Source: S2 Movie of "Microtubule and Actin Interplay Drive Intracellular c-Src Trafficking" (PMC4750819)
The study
The authors film vesicles carrying the tyrosine kinase c-Src in cultured A7r5 (rat aortic vascular smooth muscle) and RPE1 (human retinal pigment epithelial) cells, and test how the microtubule and actin cytoskeletons contribute to their positioning and movement.

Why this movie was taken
It tests the role of Arp2/3, a complex that nucleates branched actin, when microtubules are depolymerized. A7r5 cells express GFP-Src, shown here in greyscale; it marks c-Src, including on endosomal membranes. Cells were treated with 2.5 µg/ml nocodazole (depolymerizes microtubules) for 2 hours, then 50 µM CK-666 (Arp2/3 inhibitor) was added. It is not stated whether CK-666 went in before or during the recording. One panel, single confocal plane, spinning-disk microscope, 100x oil objective. The caption gives one frame every 5 s for 5 min, but the file has 301 frames, so the true interval is uncertain. No clock or scale bar is visible in the two frames checked.

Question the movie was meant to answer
How do GFP-Src vesicles behave over time in nocodazole-treated cells given the Arp2/3 inhibitor?

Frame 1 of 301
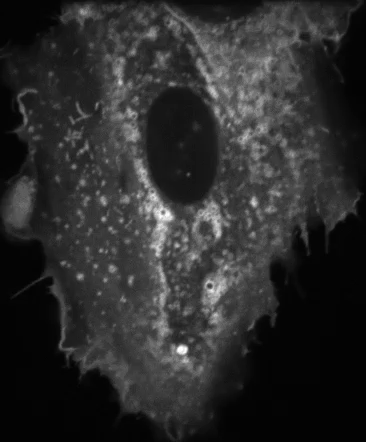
This A7r5 smooth muscle cell carries c-Src on its membranes, held there, from other work, by an N-terminal myristate and neighbouring basic residues, and shuttles it between the plasma membrane and endosomes. Normally dynein and kinesin haul such endosomes along microtubules, often gathering them near the nucleus. Actin can also act on them: Arp2/3 builds branched filaments that can push on, pull into tubules, or tether endosomal membranes. With nocodazole removing the microtubule tracks and CK-666 blocking new Arp2/3 branches, the experiment asks what movement and positioning remain.

GFP-Src marks many separate puncta scattered through the thin cytoplasm to one side of the nucleus, with a few short tubules among them. That dispersal fits lost microtubule-based gathering, although dense membrane still hugs the nucleus and runs in a band away from it. Src also outlines several round, dark-centred compartments, probably enlarged endosomes or vacuoles, and fills one very bright body, perhaps an aggregate or clustered membranes. The nucleus largely excludes it. At the margin, Src-labelled membrane forms spikes and thin fibres between concave edges, with no obvious broad lamellipodium; this suits reduced Arp2/3 activity or nocodazole-induced contractility, but one frame cannot separate them, nor show whether vesicles move.

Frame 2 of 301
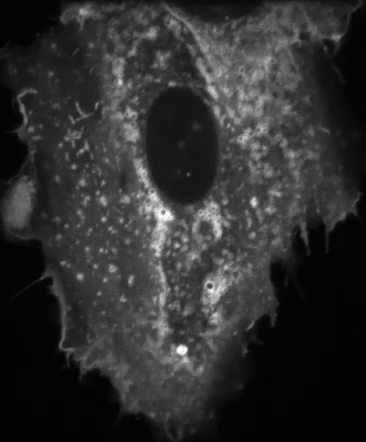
The c-Src vesicles hold their positions over this single step, while the cell edge is already changing. In the thin cytoplasm beside the nucleus, the same puncta keep the same spacing, the short tubules keep their orientation, and the large dark-centred compartments and the very bright body stay put. None makes the directed run expected of a motor hauling cargo along a microtubule, which fits the loss of those tracks. Staying this still also suggests that the endosomes are confined, probably by the crowded cytoplasm and remaining actin or by membrane contacts. One step, perhaps only a second or so, cannot show that Arp2/3 inhibition is the cause, and there is no untreated cell here to compare.

At the near flank, the long outward spike loses roughly half of its Src signal along its length, most toward the tip, so it is probably collapsing or lifting out of the plane. The other spikes and the concave edges neither advance nor retract. So the cortex can move quickly in this cell while its endosomes do not.

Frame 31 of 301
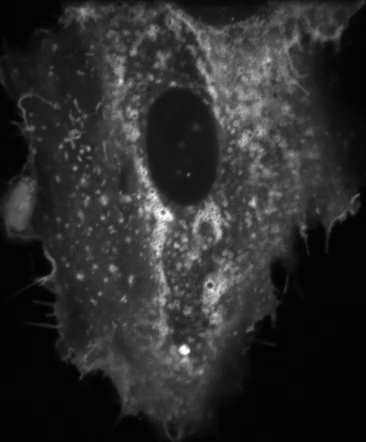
The cell's plasma membrane first pulls back and then spreads, while most of its c-Src endosomes stay put. On the lower flank nearest the scattered puncta, the long spike disappears almost at once and the corner at its base draws in, leaving a smooth, concave Src-rich rim. About midway through the interval that rim breaks up, and a thin sheet spreads a short way beyond it, bearing several fine spikes and regaining slightly more area than was lost. Farther up that side, a curled membrane fold sends an arm inward over the cell, and long thin Src-lined processes lengthen on the opposite shoulder.

So actin is probably still active at the cortex. Formins or Ena/VASP can build spikes without Arp2/3, and in other cells nocodazole frees GEF-H1 to activate RhoA, which could drive the early pulling back. The small sheet could also mean incomplete or recent Arp2/3 inhibition.

Puncta just inside the moving edge keep their mutual spacing, so the edge's movement is not dragging them along. The tubule cluster beside the nucleus does rearrange locally, its pieces bending and some looking shorter, without travelling away. This supports confinement rather than transport, though Arp2/3's share remains untested without a control.

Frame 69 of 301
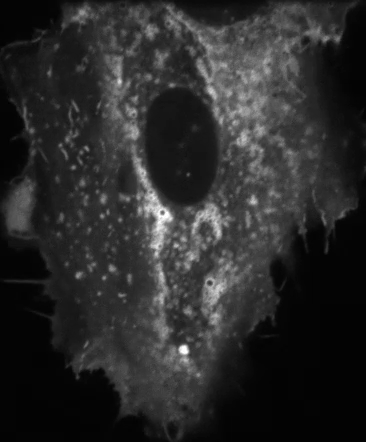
The cell is spreading its thin margin outward while its c-Src endosomes stay largely behind. Along the flank beside the scattered puncta, the Src-rich concave rim progressively straightens, shortens and fades as a thin sheet fills the bay, and two spikes beyond it persist or lengthen. Farther up, the inward arm of the curled fold thins and breaks into a row of dots, so it may have been a membrane tubule or ridge that came apart, while the margin beyond it advances at the upper corner behind a Src-lined edge. The opposite margin also fills in between its spikes. Concave arcs often mark contractile tension between adhesions, so protrusion is probably overcoming it locally. Sheet filling in between spikes need not mean that CK-666 has failed: fibroblasts lacking Arp3 lose lamellipodia yet still spread, using long filopodia as tracks between which cytoplasm advances (PMC7882613). Incomplete or recent inhibition remains possible.

The larger puncta keep their neighbours even as the edge advances. One short tubule turns in place, and the looped tubule cluster beside the nucleus opens into separate strands. Residual actomyosin forces or thermal agitation could explain such reorientation without travel, so edge protrusion and endosome transport appear uncoupled here.

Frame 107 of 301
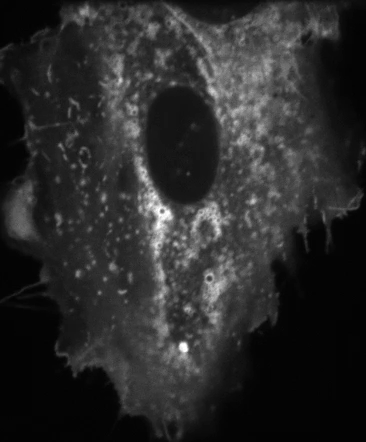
The cell abruptly forms a long, straight Src-lined process inside its upper flank, while its ordinary endosomes still go nowhere fast. The process stays rooted at the margin, reaches inward by about a third of the nucleus's length within a few frames, then swings slowly at its inner end. It could be a tubule drawn from the plasma membrane or a filopodium lying over the cell; part of its sudden lengthening may be tilting into the focal plane. Nearby, short tubules curl into a ring, perhaps by bending or fusion, though a single plane cannot tell. Larger puncta keep their spacing.

A slower motion also becomes measurable: the dark-centred compartment below the nucleus and the endosomes in the tail creep toward the nucleus, the compartment by about 3% of nuclear length beyond the nucleus's own shift. This suits weak actomyosin flow or gradual recoil better than motor transport.

At the edge, spreading has stalled. The near flank gains almost no area, its spikes swing about their bases and converge outward, its margin becomes slightly scalloped, and its lower corner gains a Src-rich rim, probably a ruffle or gathered membrane. On the opposite flank, a thin strand bridging a small gap is lost, leaving an open notch. Residual contraction could explain this, but CK-666 taking effect would look similar.

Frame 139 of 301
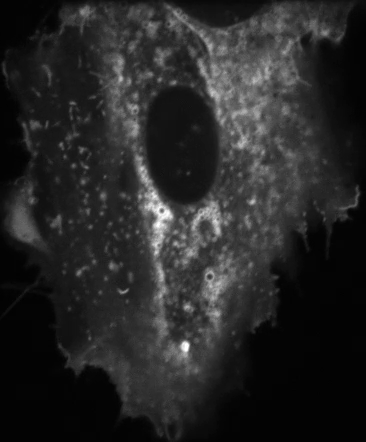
The cell keeps reshaping its endosomes in place, by bending, extending and breaking up, while none makes a long directed run. In the thin cytoplasm beside the nucleus, a short Src-positive tubule gradually lengthens into a smooth crescent at one spot. A round endosome nearby becomes joined to, or aligned with, a neighbouring piece, and a compact cluster near the flank spreads into an irregular shape. Local pulling, membrane tension or fusion could each produce this; a tubule tilting into the focal plane would also look longer. The long process inside the upper flank fades early, leaving the dots that already lined its path, and the ring beside it separates into short pieces, so both were transient arrangements rather than stable compartments.

At the margin, thin sheet spreads around the bases of the spikes, which swing and fade until one fine strand stands out, while the upper corner draws back and the Src-rich lower rim thins. A large, smooth Src-bright body at the near flank, perhaps a thick membrane fold or part of a neighbouring cell, loses its rounded outline and tapers along the margin. Protrusion and retraction therefore coexist, so uniform contraction or a cell-wide halt to protrusion as CK-666 takes effect looks less likely.

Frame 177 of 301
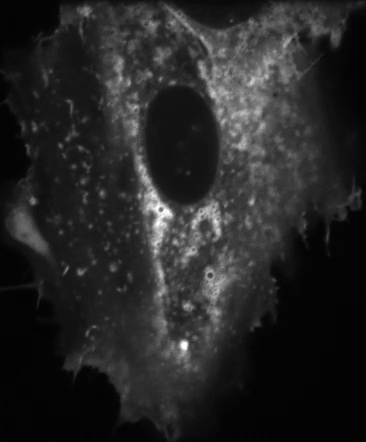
The cell continues to remodel its endosomes locally without shipping them fast or far. The Src-positive crescent in the thin cytoplasm bends progressively, curls into a hook and ends as fainter short pieces near the same spot, so its earlier lengthening did not build a stable tubule. Breakage or tilting out of the focal plane could explain the loss. Near the flank, a short rod forms early where two faint puncta lay side by side, by fusion or by tilting into view, and the round endosome beside it loses its attached tail. The irregular cluster fades, a small curled tubule becomes visible toward the lower flank, and pieces beside the upper flank align into a longer wavy strand. Bending and breaking without Arp2/3 or microtubules could come from residual actomyosin, membrane tension or thermal agitation, although incomplete drug action remains possible.

At the margin, the Src-rich rim along the upper flank fades into a thin, uneven edge, the fine strand swings about its base, and the large Src-bright body draws out into a wedge. On the opposite shoulder, folds reorganise and a long straight process emerges late, which is compatible with formin-built bundles. The larger ringed compartments shift only slightly, the one below the nucleus still creeping toward it.

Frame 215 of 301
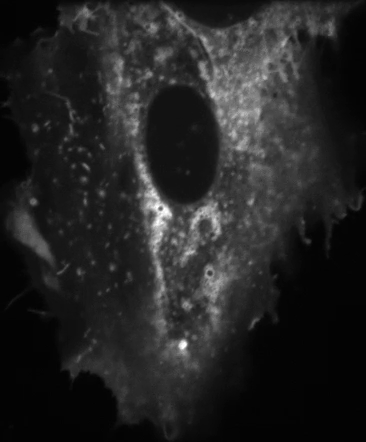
The cell keeps drawing endosomal membrane into tubules without shipping it far. Near the flank, the short Src-positive rod lengthens early into a shallow curve and then holds that shape in place. The curled tubule toward the lower flank opens into short pieces lying roughly in line, and the wavy strand beside the upper flank gains a long, thin extension toward the margin late on. In other cells, WASH and Arp2/3 help cut endosomal tubules, but the lengthening seen when they fail is attributed to pulling by microtubule motors (PMC8047104), which should be absent here; residual actomyosin pulling, fusion or tilting into the focal plane would then have to contribute. Most larger compartments barely shift, while the dark-centred one below the nucleus keeps creeping toward it.

At the opposite shoulder, the long straight process swings back toward the margin, lingers and then fades, and the surrounding folds become several drooping processes. Swinging about a fixed base suits a flexible bundle with a free tip, but not a long-lived protrusion. Farther down, one spike curls and thickens at its tip. At the near flank, a fine strand remains angled outward beside a shorter, separate spike, and a second Src-rich lobe appears beyond the tip of the wedge-shaped body, as if that membrane were extending along the margin.

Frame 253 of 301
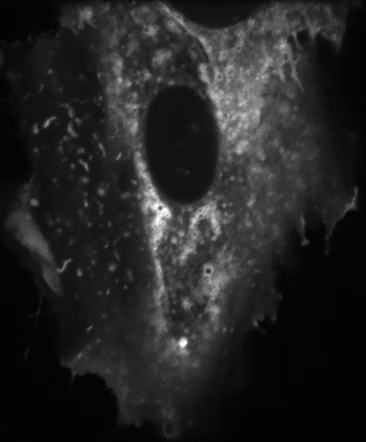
The cell now draws out or exposes several short endosomal tubules at once, still without shipping them. Src-positive dots and rods in the thin cytoplasm become longer, wavy tubules, and the shallow curve near the lower flank bends into an S-shape, each close to its starting place. Fusion, residual actomyosin pulling or tension could explain this; small vesicles beyond the nucleus also resolve into clearer rings, so a slight focus shift may contribute. The long extension from the upper strand swings within a few frames from pointing at the margin to pointing at the nucleus, then persists as a faint, partly detached strand that reaches farther toward the nucleus by the end. A thin process pivoting about one end fits this better than cargo travelling along a track. The dark-centred compartment below the nucleus still creeps toward it, while dense membrane on the opposite side of the nucleus shifts slowly toward the tail, so these motions are not drift of the whole cell.

At the near flank, the outward strand swings down to trail along the edge, suggesting weak anchorage, while a short spike beside it stays. On the opposite margin, the curled spike straightens late, and a concave edge stretches between the neighbouring spike and the cell's outer corner, probably under contractile tension between remaining adhesions. Contractility therefore probably persists at the cortex without driving fast endosome transport.

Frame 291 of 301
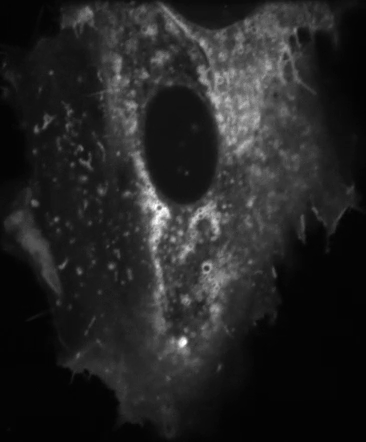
The cell's endosomal tubules bend, fork and shorten where they lie, so the drawing-out seen before does not build a steadily growing network. In the thin cytoplasm beside the nucleus, several Src-positive rods become angular or branched by the end, through fusion, side-budding or simple overlap in one plane. The S-shaped tubule near the lower flank instead compacts gradually into a short bent piece, so it recoiled, broke or tilted away. Such reversals weaken slowed scission as a sufficient explanation and suit fluctuating tension or residual actomyosin forces. The faint strand reaching toward the nucleus becomes a clear, straight process early and then shortens. The dark-centred compartment below the nucleus creeps closer to it again, by about 2% of nuclear length, while most puncta keep their places.

At the near flank, the trailing strand bends, settles back against the margin and fades into a thin line there, while the short separate spike persists and tilts about its base. The two-lobed Src-bright body beside it becomes one long spindle along the edge. The drooping processes at the opposite shoulder lengthen and straighten, while the margin below them redraws its concave edges, so cortical protrusion and tension both persist.

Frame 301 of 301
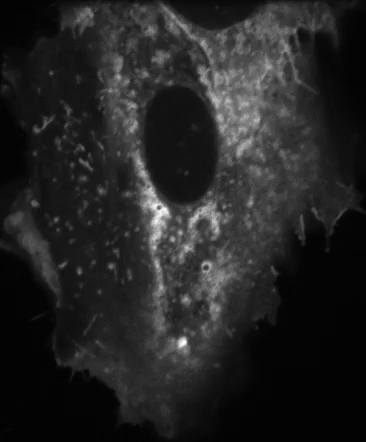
The cell ends the recording as it has behaved throughout: its c-Src endosomes flex in place and none is carried off quickly. In the thin cytoplasm beside the nucleus, a forked Src-positive piece resolves into a simpler, straighter rod, so that fork was probably overlap or a transient contact rather than a stable branch. The short bent piece near the lower flank becomes more compact, while the scattered puncta keep their neighbours. The fine strand beside the upper nucleus fades, by retracting or leaving the plane.

The cortex stays active. At the near flank's lower corner, the thin line along the edge swings inward across the corner, and a Src-lined concave rim brightens outside it as a little sheet is gained, so membrane is probably being refolded or re-extended there. The long process at the opposite shoulder simply persists.

Across the movie, losing microtubules and inhibiting Arp2/3 leaves local endosome reshaping and a slow creep of some compartments toward the nucleus, but no sustained fast transport. Residual actomyosin or thermal agitation could drive the reshaping, while the steady creep needs a directional force such as cortical flow or recoil. Without a nocodazole-only cell, Arp2/3's own contribution remains unresolved.

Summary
C-Src sits on the plasma membrane and endosomes. Other work shows that microtubule motors normally carry such endosomes, while Arp2/3-built actin can push, tether or help cut them. Frame intervals are uncertain: the times here assume 1 s (5 min in total), and a 5 s interval would multiply them by five. Two companion movies with clocks have 61 frames at 5 s, so this longer file does not match the caption's interval and duration together.

At the start, Src-positive puncta lie scattered in the thin cytoplasm, with dense membrane around the nucleus. One flank first pulls back; by frame 69 (about 1.1 min) thin sheet has filled its concave bay. A long straight Src-lined process appears inside the upper flank near frame 92 (1.5 min) and soon fades. By frame 139 (2.3 min), spreading and retraction coexist, and one endosomal tubule forms a crescent that later breaks up or leaves focus. By frame 253 (4.2 min), several wavy tubules stand out; by frame 301 (5 min), some have straightened or compacted. No followed endosome makes a sustained fast run, but the dark-centred compartment below the nucleus creeps toward it by about 15% of nuclear length. Residual actomyosin, membrane tension or thermal agitation probably drives the reshaping.

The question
The movie answers partly. With nocodazole and CK-666, most GFP-Src vesicles stay near their starting places, and many jiggle, bend or change shape there. Frames 1, 69 and 139 show larger puncta keeping their neighbours while the margin spreads. Frames 139, 253 and 301 show tubules bending, lengthening and compacting locally. The fastest movements belong to spikes and folds at the margin. Slow net displacement of some compartments means immobility is not absolute.

The movie does not show what Arp2/3 contributes. It has no nocodazole-only cell, no clear pre-CK-666 period and no actin marker. The paper's companion nocodazole-only movie shows cortactin patches against dark-centred Src vesicles, but as a small crop of another cell with no scale bar it gives no matched measure of movement. Broad sheet at frame 69 leaves drug completeness uncertain, although Arp3-deficient fibroblasts also spread (PMC7882613). Small vesicles could move briefly unseen or leave the plane.

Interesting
1. The dark-centred compartment below the nucleus moves toward it throughout, most clearly after frame 31, while the nucleus shifts only slightly. The bright body and other endosomes in the tail follow more slowly, and membrane beside the nucleus shifts the opposite way, so stage drift cannot explain it. This could be slow actomyosin flow. I am confident of the compartment's creep, moderately confident of the wider flow, and not of the cause. Track it with LifeAct and add blebbistatin.

2. Long straight Src-lined processes appear within a few frames, pivot about one end and fade: inside the upper flank (frames 88–114), at the opposite shoulder (about 155–215), and from the wavy strand near the upper nucleus (about 210–253). They could be membrane tubules pulled without microtubules or filopodia lying over the cell. Short endosomal tubules, by contrast, show no sustained increase in number. I am confident of the pivoting, not of identity. Take z-stacks with endosomal and actin markers.

3. A rounded, Src-bright body at the flank tapers from about frame 107, gains a second lobe near frame 200 and becomes a long spindle along the margin by frame 291, nearly doubling in length. It could be a membrane fold, a relaxing bleb or part of a neighbouring cell. The elongation is clear, its identity is not. Use a membrane dye, z-stacks and a second label for neighbouring cells.

